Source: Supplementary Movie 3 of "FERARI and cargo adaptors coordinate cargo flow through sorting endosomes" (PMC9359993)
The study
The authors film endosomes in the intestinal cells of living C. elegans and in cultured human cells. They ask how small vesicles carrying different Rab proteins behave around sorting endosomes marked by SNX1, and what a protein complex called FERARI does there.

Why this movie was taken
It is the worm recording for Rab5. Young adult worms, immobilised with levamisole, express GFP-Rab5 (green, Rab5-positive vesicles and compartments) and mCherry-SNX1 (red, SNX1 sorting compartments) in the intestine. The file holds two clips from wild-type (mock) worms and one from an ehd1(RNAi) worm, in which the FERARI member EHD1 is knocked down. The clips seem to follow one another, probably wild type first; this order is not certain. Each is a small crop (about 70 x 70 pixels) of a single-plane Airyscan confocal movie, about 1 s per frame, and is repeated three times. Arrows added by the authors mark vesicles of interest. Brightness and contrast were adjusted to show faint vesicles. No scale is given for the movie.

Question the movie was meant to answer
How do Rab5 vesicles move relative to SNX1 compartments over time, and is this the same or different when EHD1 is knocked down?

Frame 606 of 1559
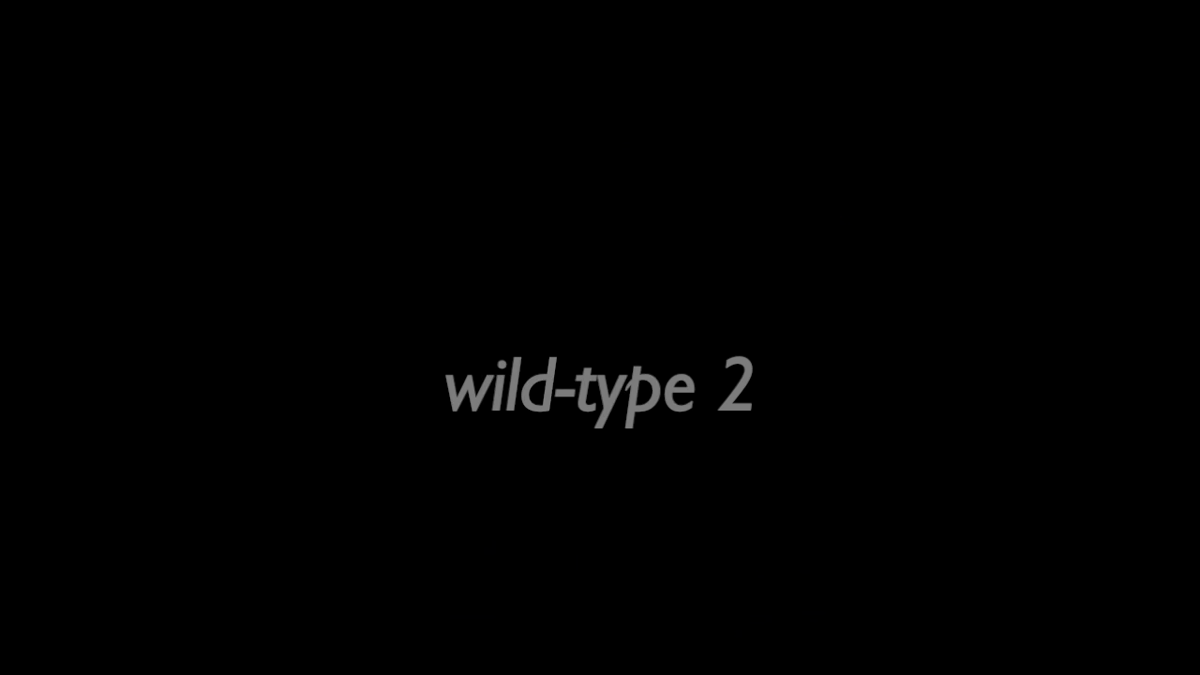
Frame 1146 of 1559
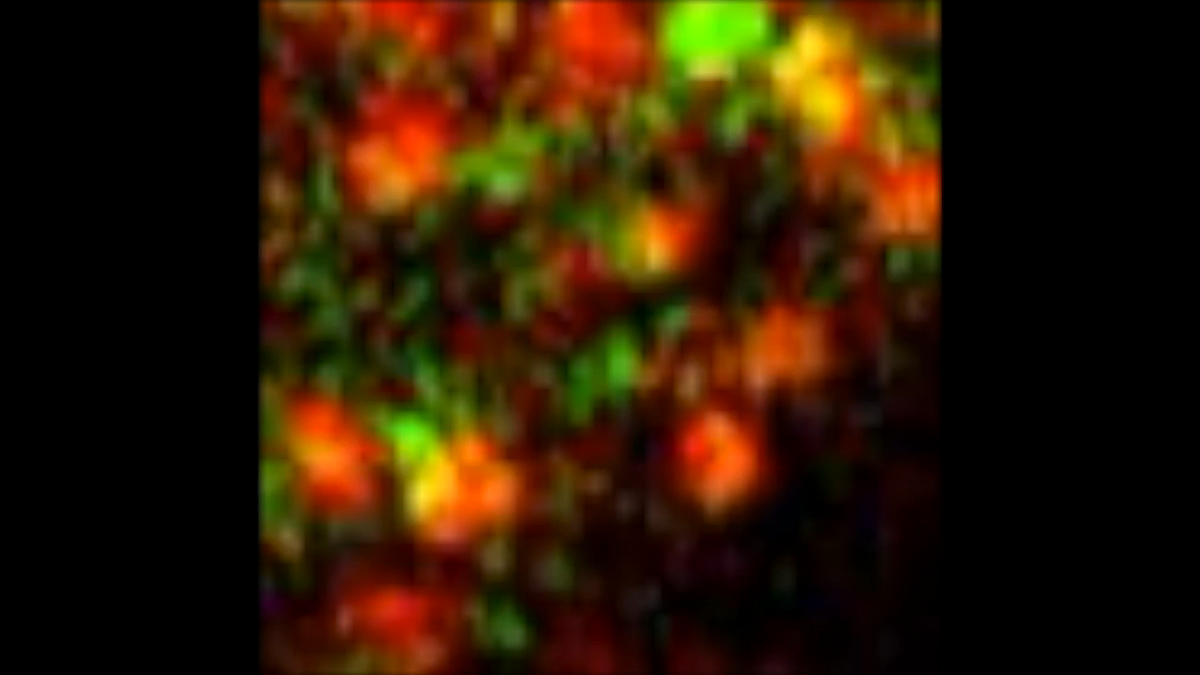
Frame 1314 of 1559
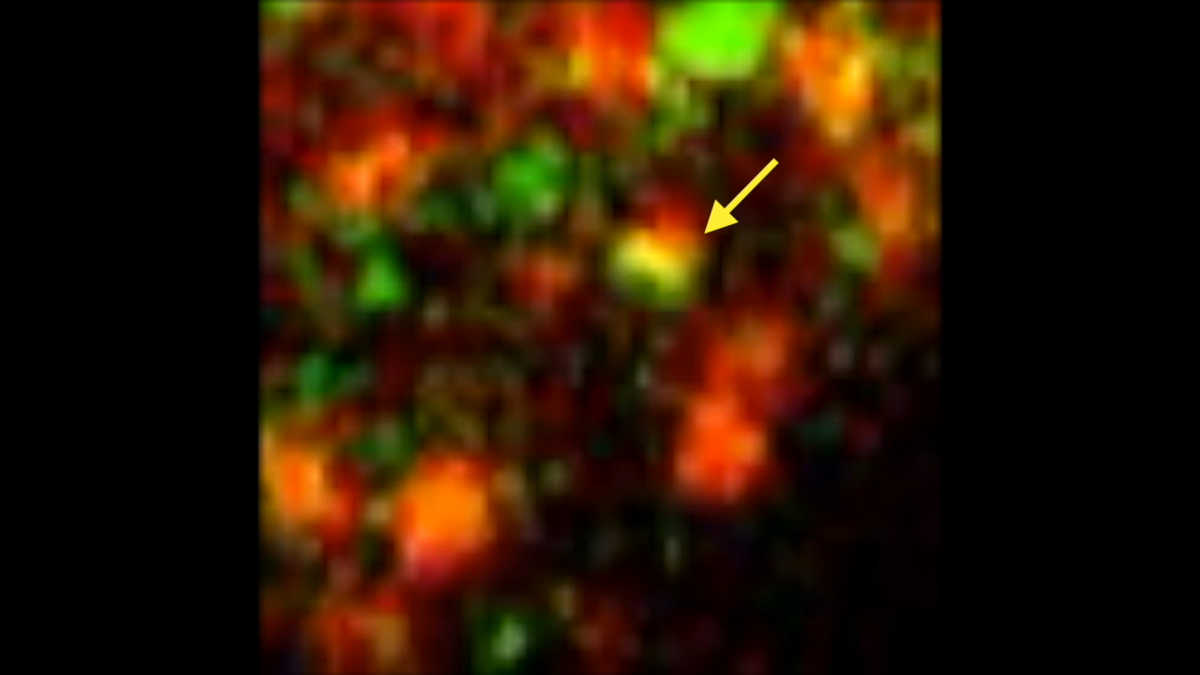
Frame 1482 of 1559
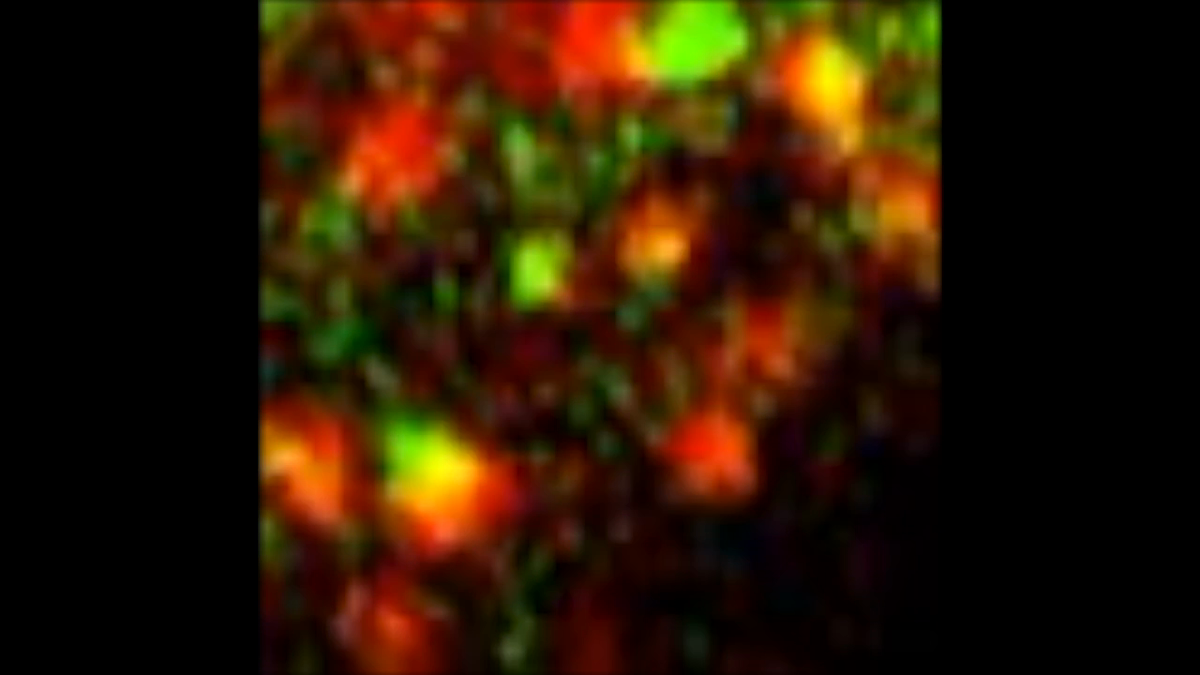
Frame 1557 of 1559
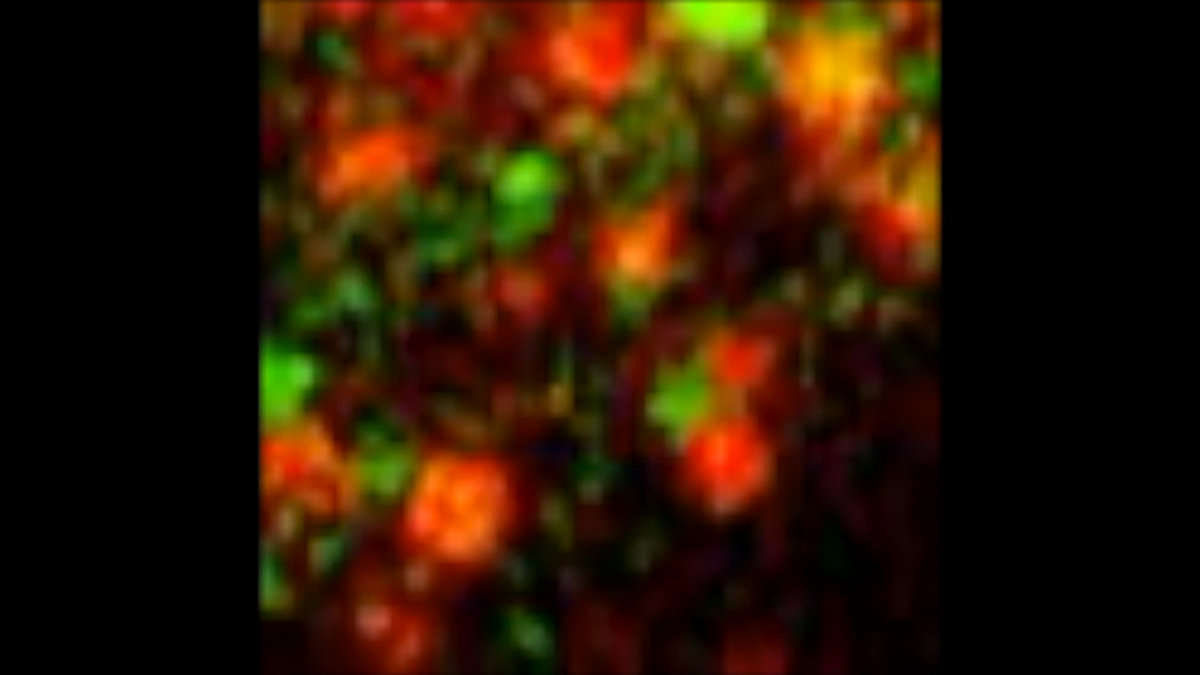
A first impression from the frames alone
A Rab5 cap may merge into an SNX1 compartment in the knockdown, an unmarked event unlike the marked brief touches. Early in the replays (1146, 1249, 1365, 1480, 1482) a Rab5 cap protrudes from the SNX1 flank and continues into an overlapping zone. In other views the cap is gone and Rab5 lies as a strip across the top of the compartment (1173) or weakly along its upper edge (1403). The compartment is then nearly uniform with little separate Rab5 (1211, 1288, 1441, 1518), while SNX1 persists. If that is the true order, Rab5 moved from a protruding vesicle into the SNX1 area and then dispersed, as collapse fusion followed by Rab5 loss would look. A reduced-EHD1 cell might then sometimes complete fusion instead of letting go. A vesicle leaving or sliding over the top would look similar.

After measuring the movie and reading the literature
Rab5 cap vanishes on endosome; merging not shown
In one worm gut recording with reduced EHD1, a Rab5 vesicle sits beside a sorting endosome for at least 10 seconds, comes to overlap it and disappears within about 2 seconds, but its signal is lost rather than kept, as also happens when vesicles let go in both normal recordings of the movie.

The missing tests come first. Whether this Rab5 vesicle fused cannot be settled here: there is no depth series, no membrane or cargo marker and no matched fusion standard, and I found no vesicle leaving. This is 1 event in 1 EHD1-knockdown clip.

The sequence is real. The clip runs about 34-35 s and is replayed four times, twice without arrows. In true order, a Rab5 cap sits on the upper-left flank for about 10 s, lies over the compartment at 10-11 s and is gone at 12 s. The cap is unmarked, but the authors point to the same compartment at 4-7 s for another vesicle; Fig. 1e shows both.

Merging predicts that Rab5 lost from the cap should appear in the compartment. Mean green inside did rise for one frame, 128 to 146, but then fell to 82 by 12 s, while total green fell from 119±11 to 80, 53 and 46±9. There was no whole-frame jump. The video is contrast-stretched and partly clipped, so these values are relative.

Ordinary release looks similar. In 2 of 2 wild-type clips, local green drops within 1-2 s at the end of the marked kiss: 80, 36, 16 in one and 53, 16, 14 in the other. In the first, a free vesicle becomes clearly visible only about 2 s later, and earlier it changes from cap to overlap and back. Only one plane was imaged.

Several results go against this reading. The target stays greener than other compartments afterwards, brief green peaks return at 14, 16 and 28 s, and most bright free blobs did not vanish abruptly. I therefore hold release or exit from focus at about 65%, not as shown. Fusion with very fast Rab5 loss stays possible; Rab conversion takes minutes, but that is a different process. Any role of EHD1 is untested.

The docking time is not unusual. Supp. Fig. 3a shows knockdown contacts mostly below 10 s, with about 8 above 12 s and the longest near 25 s. The source paper is the nearest known work, and reports both shorter knockdown contacts and Rab5 fusion with larger endosomes. What remains new is only the description of one unlabelled cap. No matching case was recognised in Movies 5, 7 or 8; only Movie 8 has ehd1(RNAi) clips, with Hrs. Volumetric imaging with a cargo or membrane marker, scored blind, would decide it.

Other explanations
1. Full fusion followed by Rab5 loss, about 12%. FOR: the patch moves inward, no separate leaver seen, green inside rises at t9 and target green afterwards stays above other compartments. AGAINST: total not conserved. Rab5-to-Rab7 conversion takes a few minutes (PMC11914609), though that is not a direct measure of Rab5 loss after fusion. In Movie 7 (Rab5/Hrs fusion) a green patch at the second marked event persists for 20 or more frames, but patches on the same compartment also fade over about 10-20 frames (viewed); not a matched control.
2. Vesicle only overlapped in projection, without membrane contact, about 15%. FOR: one plane. AGAINST: stays on the same flank about 10 s.
3. Imaging or processing artefact, about 8%. AGAINST: no registration jump, replays agree. FOR: bleach correction, contrast stretching and clipping limit all intensity claims.

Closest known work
PMC9359993 (opened; source and nearest): same clip; FERARI-dependent kiss-and-run, shorter contacts after ehd1 knockdown with a tail to about 25 s, Rab5 fusion with larger endosomes. Left as new: only the description of this one unlabelled cap and its signal loss. PMC11914609 (opened, passages): C. elegans intestinal Rab5; Rab conversion takes a few minutes; not SNX1 kisses. PMC8186482 (opened, passages): kiss-and-run versus full fusion of late endocytic organelles in HeLa; other organelles and genes. PMC7511005 (abstract only, not opened): EHD1/EHD4 in endosome fission; no single contacts.

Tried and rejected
Departing-vesicle search by sector: uninformative, background haze. Free-blob lifetime as a null for leaving focus: went against my reading; strict linking broke tracks, and with relaxed linking most bright free blobs stayed nearby in the next frame, so abrupt loss of a free vesicle was not common. Movie 5 as fusion standard: green body stays bright and separate after the arrow. Movie 7: different labels (RFP-Rab5/GFP-Hrs), viewed only. SNX1 red as focus check: near saturation.

